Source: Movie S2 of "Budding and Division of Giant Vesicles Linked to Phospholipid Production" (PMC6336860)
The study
The authors make cell-free giant vesicles from two reactive precursors, an alkyne-bearing lysolecithin (LH) and a short alkyl azide (AH), plus a little cholesterol. A copper(I) catalyst joins LH and AH into a synthetic phospholipid containing a triazole ring (TPC). They test what making this lipid in place does to the vesicles.

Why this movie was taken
It is a second example, besides Movie S1, of a single vesicle in the presence of both catalytic solution (copper(I) chloride with ascorbic acid) and added LH and AH/cholesterol. Movies like this were also used to measure vesicle outlines. Single-panel phase contrast, 40× objective, sealed chamber on a glass slide, 22–25 °C; no fluorescent marker, grey levels show optical contrast only. The printed clock appears to read hours:minutes:seconds:frames, running from about 13 min to 23 min 17 s, probably counted from mixing (not stated for this movie). Scale bar 10 µm.

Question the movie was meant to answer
Do the shape, size and contrast of a giant vesicle change after catalyst and precursors are added, and if so how and when?

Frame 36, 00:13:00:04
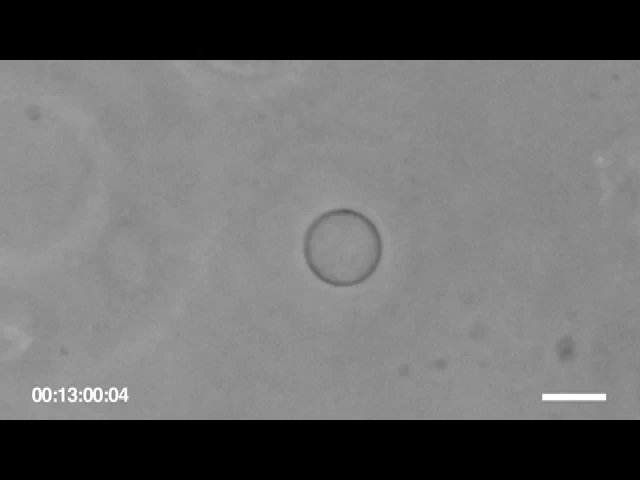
This is a cell-free giant vesicle: a closed lipid membrane around a water-filled lumen, with no proteins, cytoskeleton or metabolism, so its shape depends on membrane area, enclosed volume, and the membrane's tension and preferred curvature. Its building blocks are LH, a one-tailed lysolipid, AH, a short azide-bearing chain, and some cholesterol. Copper(I), kept reduced by ascorbic acid, can join LH's alkyne to AH's azide, giving TPC, a two-tailed phospholipid that should pack into a bilayer differently from its precursors. The experiment asks what happens when this lipid forms in place while more precursor is supplied. New lipid could add area faster than water enters, leaving a floppy membrane; area and volume could rise together, enlarging a sphere; or changed packing could bend or destabilise the membrane.

At 13 min, probably counted from mixing, the vesicle is a smooth sphere about 12 µm across. A sphere holds its volume with the least area, so the membrane has no visible slack. Its thin, even rim suggests one or a few bilayers, and the lumen matches the medium in contrast, so no dense lipid material has visibly accumulated inside. Reaction may already be under way, but phase contrast cannot distinguish TPC from its precursors.

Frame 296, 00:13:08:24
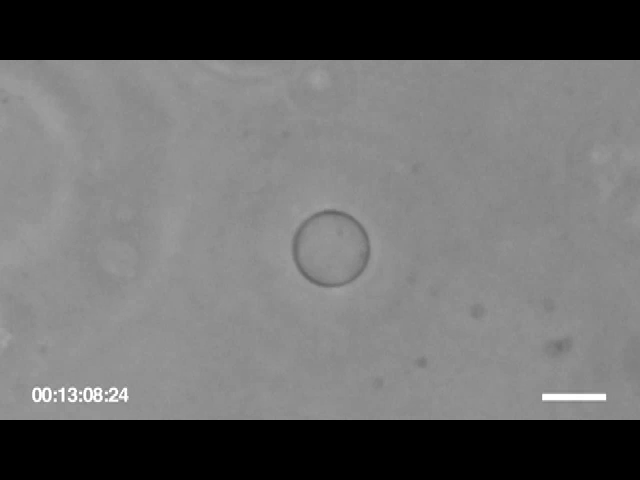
The vesicle holds its size and shape over these nine seconds: it is still a smooth sphere about 12 µm across, so area and volume show no measurable mismatch. If TPC is already forming or precursor is entering the membrane, the effect is too small or too slow to see on this timescale.

The vesicle drifts about 2 µm while several nearby particles shift the same way, which fits slow flow in the chamber better than any force the membrane generates. A faint speck now lies within its outline. It could be a small lipid aggregate in the lumen, or a particle passing above or below, and a single focal plane cannot tell which, so it is not yet evidence of internal lipid. The outline shows no visible undulation, consistent with a membrane that still has little spare area.

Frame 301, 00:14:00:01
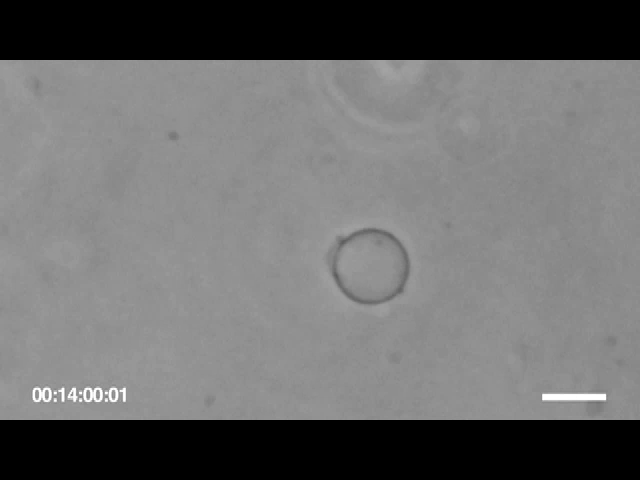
The vesicle's surface is no longer uniform: between 13:09 and 14:00 it gains two small dark bumps, on nearly opposite sides of the rim, and a faint crescent outside the membrane beside one of them. The main body stays a sphere about 12 µm across.

The bumps could be aggregates of added LH and AH/cholesterol sticking to the outer surface, or excess membrane leaving as small buds, as would happen if lipid entered the outer leaflet faster than the inner. The crescent may be a shallow bleb or an attached, out-of-focus lipid structure. A micrometre-sized bud needs under 1% of this vesicle's membrane, so the steady diameter does not exclude slight area growth. Neither reading shows that TPC has formed.

The speck noted earlier has kept nearly the same place within the outline while the vesicle drifted about 7 µm, so it is probably in the lumen or attached to the membrane, not a passing particle.

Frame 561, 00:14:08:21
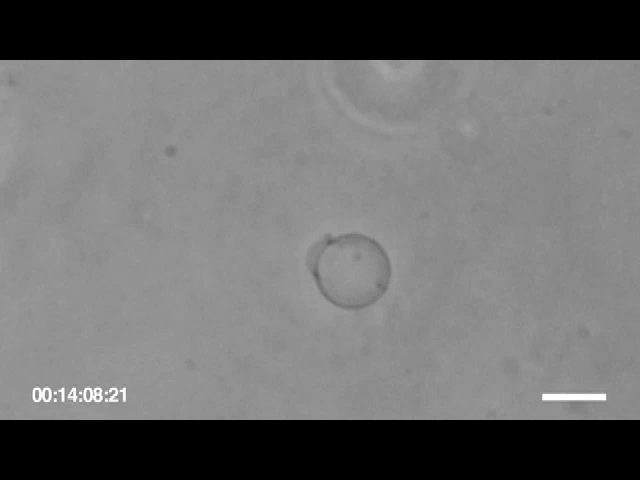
The vesicle now carries a distinct side compartment: over eight seconds the faint crescent becomes a low, rounded cap, reaching about 1.5 µm beyond the main outline and meeting it at two dark points. The body stays close to 12 µm across and nearly circular beneath the cap, so the whole membrane is not simply becoming floppy. Spare membrane could be bulging outward, an outer bilayer could be lifting off an inner one, or a small vesicle or lipid deposit could be attached there.

Some of the cap's apparent growth may be the vesicle turning. The opposite bump moves from the rim to inside the outline, and the earlier speck shifts inward by nearly 2 µm. Both could be carried by a tumbling vesicle or slide along its fluid membrane, so that bump is not a fixed outward bud. The rim also fades, but a focus change could explain this, so it does not show membrane thinning or TPC formation.

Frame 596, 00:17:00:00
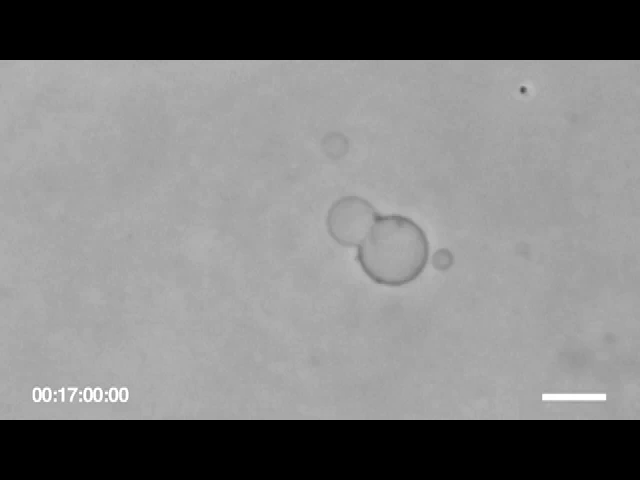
The vesicle now has two large lobes: where the low cap sat, a nearly complete sphere about 8 µm across joins the main body at two dark points. The cap was steady just after 14:09, so most of the growth falls in the unseen interval before 17:00. It weakens the lipid-deposit and rotation readings, although an attached vesicle that swelled remains possible.

The main body shrinks from about 12 to 11 µm. If the lobe is a bud, combined area has risen by roughly a fifth to a quarter while volume has changed little, as expected if membrane grows faster than water enters and lumen moves into the bud. That area could come from added LH and AH, from TPC formation, or from hidden membrane layers. The lobe's paler rim suggests fewer bilayers than the body, so an outer bilayer peeling outward also remains possible.

Two smaller vesicles nearby may be released buds or drifting neighbours; neither's origin is visible.

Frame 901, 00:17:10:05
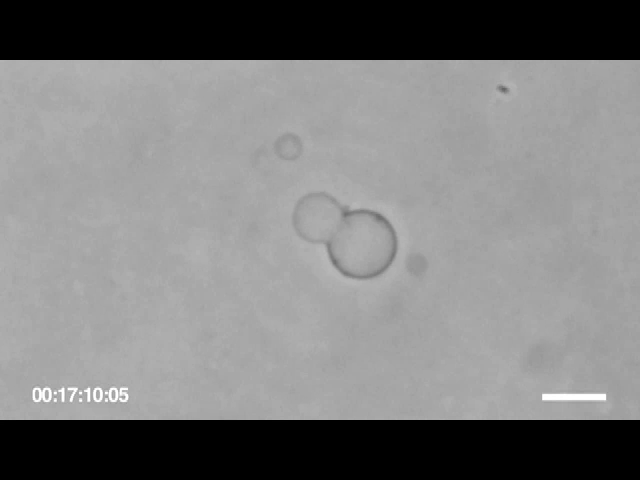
The vesicle keeps its two-lobed shape for ten seconds but appears to go on slowly feeding the lobe: the body, about 11 µm across, narrows by about 0.1 µm while the lobe, about 8 µm across, widens by slightly less. The trend is close to the limit of what the outlines can show, yet the two lobes change in opposite directions, as expected if lumen and membrane still pass between them. Both remain smooth spheres joined at nearly the same angle as the pair drifts about 5 µm, so the lobe is firmly attached. If it is a bud, spare area has largely been used to make two taut spheres, and a narrow neck could hold that shape. The frames do not resolve whether the lumens connect.

A dark speck on the main body shifts between the rim and just inside the outline within seconds while the lobe axis barely turns. It probably slides along a fluid membrane, though the pair rolling about its long axis could look similar.

The small vesicle beside the body moves about 1 µm farther away and leaves focus, so it is not rigidly attached; a thin tether or earlier release remains possible. Nothing here distinguishes TPC formation from precursor uptake.

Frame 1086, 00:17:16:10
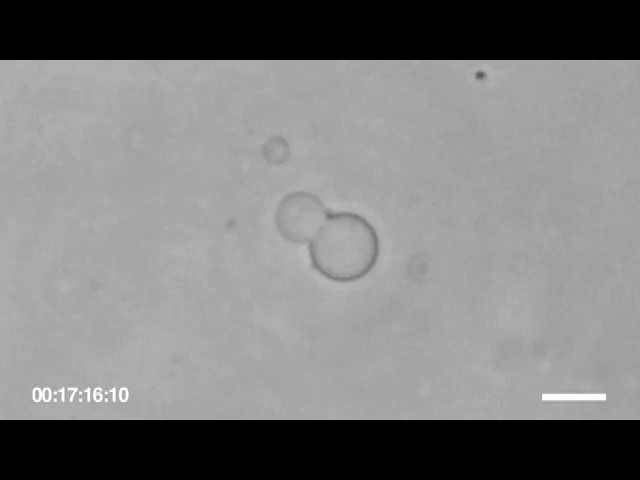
The two-lobed vesicle continues its slow shift from body to lobe: since 17:00 the body has lost about 0.15 µm of its 11 µm diameter and the lobe has gained about 0.1 µm on its 8 µm. Total area and volume are unchanged within error, so the vesicle is redistributing what it has; any lipid uptake or TPC formation is too slow to see. The pair drifts about 3 µm and its axis turns only a few degrees.

The join may be broader than the narrow neck suggested earlier: the centres sit about 8 µm apart, closer than the two radii combined, and the body's dark rim fades between the junction points. A wide opening, a flattened contact or a narrow neck seen at a tilt could each look this way. The dark deposit at one junction point stays put, while a small bump becomes clearer on the body's rim near the other, probably an aggregate or tiny bud.

The small vesicle beside the body is left about 3 µm farther behind as the pair drifts, so it moves independently and any tether must be long or slack. Its origin remains unseen.

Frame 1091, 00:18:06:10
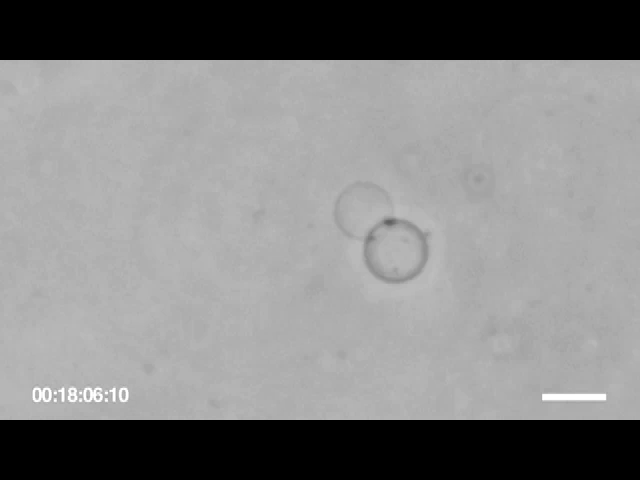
The vesicle has moved much more of its contents from body to lobe: between 17:16 and 18:06 the lobe grows from about 8 to 9 µm across, while the body shrinks from just under 11 to about 10 µm. The lobe widens several times faster than during the slow drift just before, so the flow sped up in these 50 unseen seconds. Treated as two spheres, their combined volume is unchanged within error, which favours lumen passing through an open connection over an attached vesicle swelling independently. Combined area rises only about 2%, too little to prove lipid uptake or TPC formation during this interval. Why the flow favours the lobe is unclear; continued area growth or a tension difference could drive it.

The body's rim now appears nearly complete across the overlap, which weakens my earlier suggestion of a broad opening and favours a small neck within a tilted pair. The junction deposits look denser, and small specks and a short projection mark the body. These are probably lipid aggregates or tiny buds, though rotation and refocusing could have revealed existing ones.

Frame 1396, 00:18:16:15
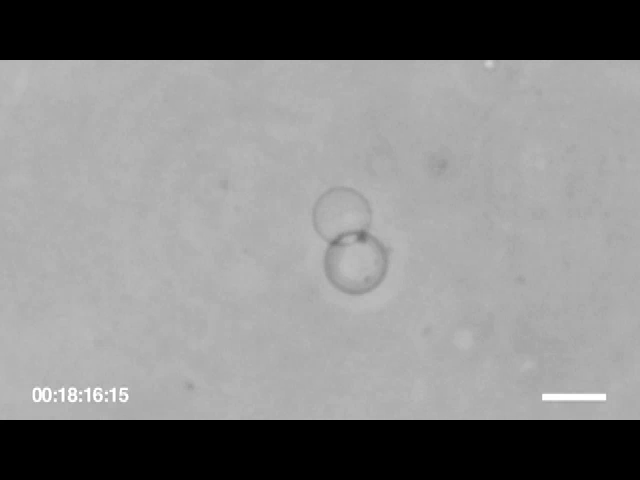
The vesicle's transfer from body to lobe has nearly stopped: over ten seconds the two stay about 10 and 9 µm across, with changes under 0.1 µm. Neither lumen flow nor area growth is clearly measurable, and slow lipid uptake or TPC formation could continue undetected.

The pair drifts and turns by about 20°, with the lobe and both junction deposits swinging together, so the deposits probably sit at the join. The centres first move slightly apart, to about 8.2 µm, then closer, to 7.7 µm, so the long axis is probably tipping out of the focal plane. As it tips, a pale, lens-shaped zone about 5 µm wide appears between them. A broad circular junction seen obliquely could look like this, but two touching spheres tilted this far would project an overlap of about the same width and height. Because tilt can only shorten the distance between centres, the 8.2 µm seen earlier limits any circular opening to roughly 4–5 µm. The lens therefore adds no evidence for a wide neck, and the frames still do not show whether the join is open or closed by membrane.

The side projection turns the same way and remains attached. Specks within the body's outline shift, probably through rolling or sliding in the fluid membrane.

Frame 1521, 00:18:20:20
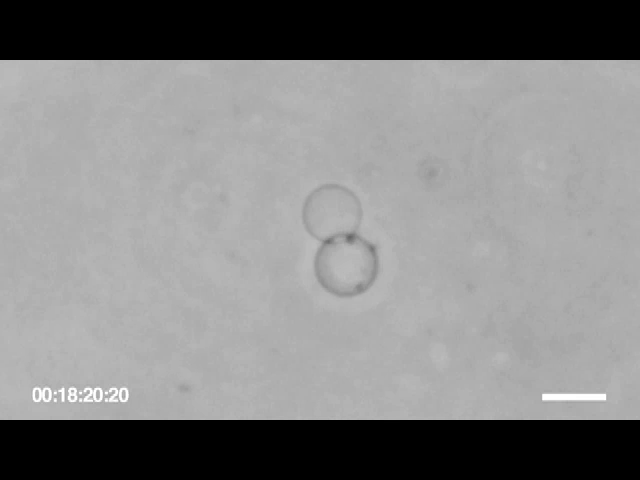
The two-lobed vesicle keeps its membrane area and volume while rolling. Over four seconds the body stays about 10 µm across and the lobe about 9 µm, so the transfer of lumen and membrane between them is still paused. Any TPC formation or precursor uptake is too small to measure here.

The lobe and body centres gradually move apart in projection, from about 7.7 to 8.3 µm, and the pale lens between them narrows. With both sizes fixed, the pair's long axis is probably tipping toward the focal plane, although a tightening join could also separate the lobes. Marks on the body shift too: the internal-looking speck moves out to the rim farthest from the lobe, while the side projection moves toward the lobe and now looks like a dark bump on the rim. Their shared timing suits rotation, with some sliding possible. The projected overlap therefore changes with tilt and is a poor guide to neck width. The dark deposits remain at the join, supporting their attachment there.

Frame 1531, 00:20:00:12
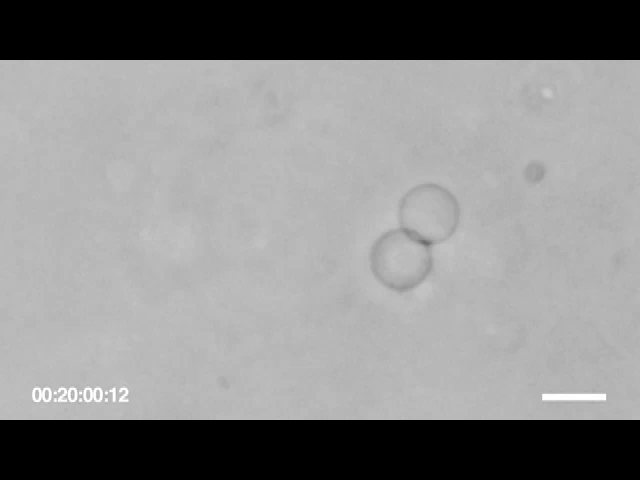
The vesicle has become two nearly equal compartments. During 100 unseen seconds the body loses about 0.3 µm and the lobe gains about 0.2–0.3 µm, leaving each about 9.6 µm across at an unchanged combined volume, so the transfer went on, more slowly than before 18:06. The near match suggests an answer to my earlier question about why lumen flows toward the lobe: for a fixed total volume, two joined spheres hold the most membrane when they are equal, about 26% above the original sphere. Slow area growth would therefore drive them toward this state, and further area would then need more water inside or additional buds. But the unequal lobes at 18:20 already held almost that area, so this last step needed well under 1% more. A difference between the leaflets or in tension could have driven it as well as precursor uptake, TPC formation or unfolding of hidden layers.

The compartments remain attached after turning about 45°, if the darker-rimmed one is still the body, and a dark strip now spans their join, probably the junction deposits seen at a new angle. It does not show whether the lumens are sealed off. The specks within the body's outline are no longer visible and its rim is paler, but a small bump sits on the rim away from the lobe. Rolling and softer focus could explain this, so lipid absorption or layer loss is unproven.

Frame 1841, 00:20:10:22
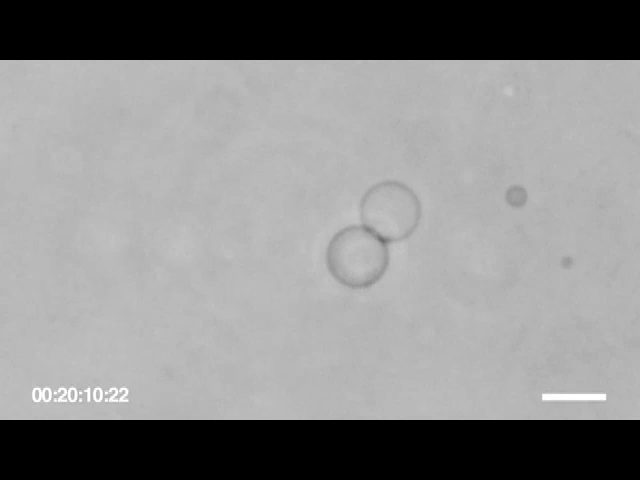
The two-compartment vesicle is stable near the equal-sphere state: over ten seconds body and lobe both stay about 9.6 µm across. Lumen and membrane transfer is therefore paused or too slow to see. That fits the area limit proposed earlier but does not prove it, since transfer had also nearly stopped just after 18:06, before the lobes were equal. Precursor uptake and TPC formation could continue unseen.

The pair drifts about 7 µm and its axis swings by about 10° and ends about 5° from where it began, with the dark strip still at the join. The centres move from 8.4 to 8.8 µm apart at fixed sizes, so the pair is probably tipping toward the focal plane. The lobe remains attached, though a membrane-sealed contact and an open neck remain indistinguishable.

The small bump on the body's rim away from the lobe comes and goes. The body's rim darkens while the lobe's hardly changes; with no change in size, this favours focus or tilt over a gain or loss of layers.

The neighbouring small vesicle moves on a different path, so it is not rigidly attached to the pair.

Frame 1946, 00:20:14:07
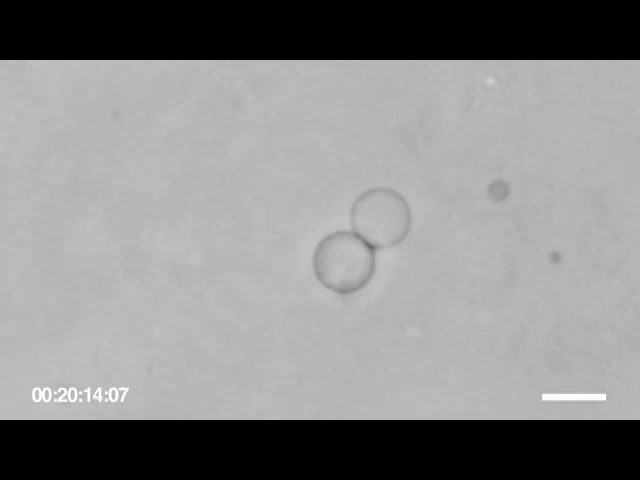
The vesicle keeps its two compartments equal over these four seconds: body and lobe are both about 9.6 µm across and differ by no more than about 0.1 µm. No lumen or membrane transfer is measurable, and any TPC formation or precursor uptake remains too slow to see.

The geometry limits the join further. Tilt can only shorten the distance between centres, and that distance now reaches about 9 µm, close to what touching spheres of this size would show. A circular opening could therefore be no more than roughly 2–4 µm wide, the range set by where in the blurred rim the membrane is taken to lie. It cannot distinguish a small open neck from a sealed contact.

A submicrometre bump gradually emerges from the body's rim away from the lobe, as the pair drifts about 2 µm and its axis turns about 5°. It is probably the intermittently visible mark rolling or sliding into profile, although a tiny new bud or lipid aggregate is possible.

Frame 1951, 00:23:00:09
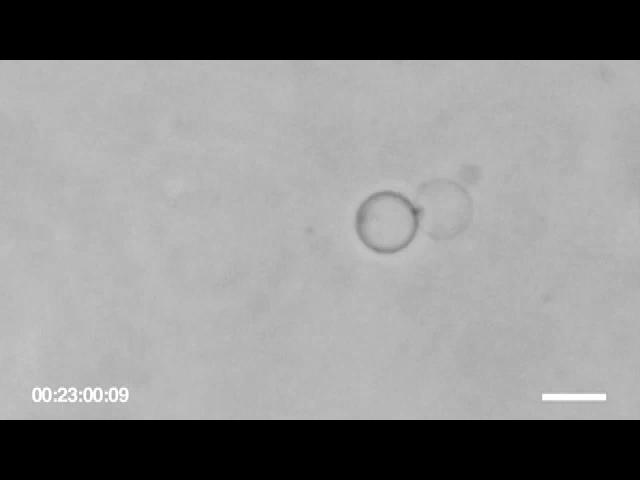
The two compartments keep their sizes after almost three unseen minutes. Body and lobe are both about 9.6 µm across, equal within about 0.1 µm, so neither net transfer nor growth is measurable. This fits the equal-sphere limit proposed earlier, although a sealed join or exhausted lipid supply would look the same.

Their contrast has split: the body's rim is now dark and sharp, while the lobe's is faint and hard to follow near the body. With centres about 9 µm apart in projection, a touching pair could be tilted enough to put the lobe some 2–3 µm out of focus, which probably explains the fading since 20:14. Focus is unlikely to be the whole difference, because even at its sharpest the lobe's rim has been only about half as dark as the body's. Fewer bilayers in the lobe, or a different composition, probably contribute. Its retained outline argues against collapse.

The axis has turned about 35–40°, and the strip at the join now appears as a compact deposit on the body's rim, facing the lobe. The join itself is less clear, so the lobe may still be tethered or merely adjacent; separation is not shown, nor is TPC formation.

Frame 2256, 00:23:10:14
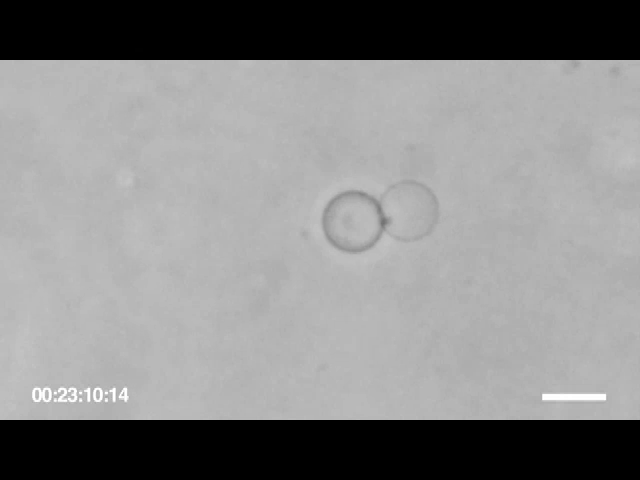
The two compartments still travel as a pair, which makes the separation left open in the last note unlikely. Over ten seconds the pair drifts about 5 µm, yet the centres stay 8.7–9.3 µm apart and the axis ends within a few degrees of where it began. A blurred neighbour, by contrast, shifts about 4 µm relative to the lobe. The 9.3 µm reached near 23:06 is close to the spacing of two touching spheres, so no wide opening is left room at the join, and the pair then lay nearly flat. The lobe's rim stayed much fainter than the body's even so, which again suggests fewer bilayers or a different composition. A membrane neck, a short tether or adhesion could hold them, and the frames cannot show whether the lumens connect.

Body and lobe keep their equal sizes, so net transfer, lipid uptake and TPC formation are undetectable here. The junction deposit moves roughly 1.5 µm along the body's rim, crossing the line between the centres. It probably sits off-centre at the join and is carried round as the pair rolls about its long axis, although sliding in the fluid membrane would look similar. The lobe's outline sharpens somewhat without changing size, supporting focus rather than membrane loss as the cause of its recent fading.

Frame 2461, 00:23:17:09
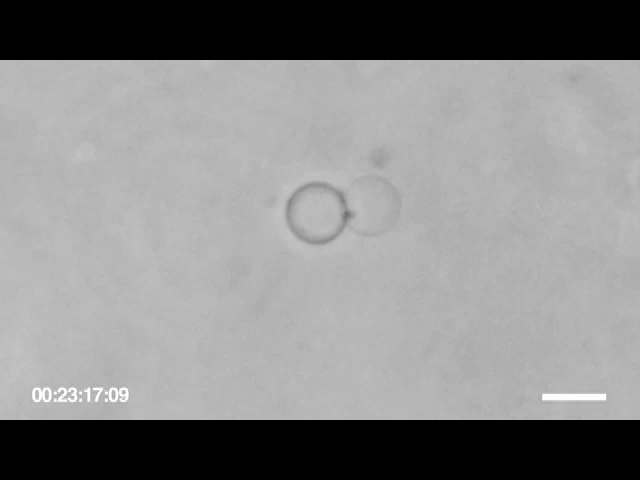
The two compartments end the movie still paired and unchanged in size, both about 9.6 µm across, so transfer, lipid uptake and TPC formation remain undetectable over these seven seconds. Around 23:15 the lobe's dark outline is briefly replaced by a pale ring of the same size, then partly returns, while the body stays sharp. A burst or dissolved vesicle would not recover like this; the reversal is what a sphere carried far out of focus would show, so the lobe probably tips deeper and back. The pair drifts about 6 µm with centres about 8.1–8.8 µm apart, and the junction deposit stays on the body's rim facing the lobe, so something still holds them, through a neck, tether or adhesion.

Overall, one 12 µm sphere became two with similar combined volume and roughly a quarter more area. Most of that area was already present at 17:00; afterwards the vesicle mainly shifted lumen and membrane from body to lobe until they were equal. This fits membrane growth outpacing water entry, but precursor uptake, TPC formation and unfolding of hidden layers remain indistinguishable without controls lacking catalyst or precursors.

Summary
This cell-free vesicle's shape is set by membrane area, enclosed volume, tension and preferred curvature. A sphere has the least area for its volume, so added membrane without matching water must go into new shapes. At 13:00 the vesicle was a smooth 12 µm sphere. By 14:00 it had small surface bumps and a faint crescent, which became a low cap by 14:08. By 17:00 an attached lobe about 8 µm across stood there, beside a body reduced to about 11 µm. Over the next seconds the body appeared to narrow slowly and the lobe to widen. By 18:06 they measured about 9 and 10 µm, and from 20:00 to 23:17 both stayed near 9.6 µm, still paired. If the lobe is a bud, total volume was roughly conserved while area rose by about a fifth to a quarter by 17:00, depending on how wide the join was, and little after that. Lumen and membrane therefore probably moved from body to lobe, fastest between 17:16 and 18:06. The end state is probably two linked compartments; detachment was not seen.

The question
The movie answers it partly. Shape clearly changes from one sphere (13:00) to a capped sphere (14:08), then two unequal lobes (17:00) and two equal ones (20:10). The original body shrinks from 12 to about 9.6 µm, while combined area ends roughly a quarter higher at similar volume. The area gain falls mostly in the unseen interval from 14:09 to 17:00. Contrast changes less clearly: the lobe's rim is paler than the body's from 17:00 on, about half as dark even when sharpest, but its near-disappearance at 23:15 is focus. Bud formation recurs in the paper's Movies S1 and S4, so it is not peculiar to this vesicle. None of the four movies lacks a lobe or bud or is described as a control without catalyst or precursors, so they cannot show whether TPC formation, precursor uptake or unfolding of hidden layers caused it.

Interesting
First, the lobes become equal, then stop changing. Two equal spheres hold the most area for two spheres of fixed total volume [PMC12113545 gives the same limit], so growth may have reached that limit through an open neck. Confidence is low to moderate: at 18:06 the unequal pair already held nearly that area, so leaflet imbalance or tension could have driven the last step, and a sealed join or exhausted supply would also stop it. Movie S3 is described as DNA passing from a mother vesicle into its bud, which supports an open neck in this system. Bleaching a lumen dye in one lobe would test connection here, and lowering outside osmolarity would test the volume limit.

Second, the lobe's rim is paler than the body's throughout, and the buds in Movies S1 and S4 are likewise much paler than their mothers. An outer bilayer may have peeled away, or buds may differ in composition. Confidence is moderate, since focus and the small size of those buds contribute. Focal stacks with a calibrated membrane dye would count bilayers.

Third, dark deposits persist at the join and turn with the pair, after a bump appeared beside the early crescent. Lipid aggregates may feed growth or gather at the curved neck. Attachment is fairly certain, their role a guess. Labelled LH and AH, with catalyst-free controls, would test it.

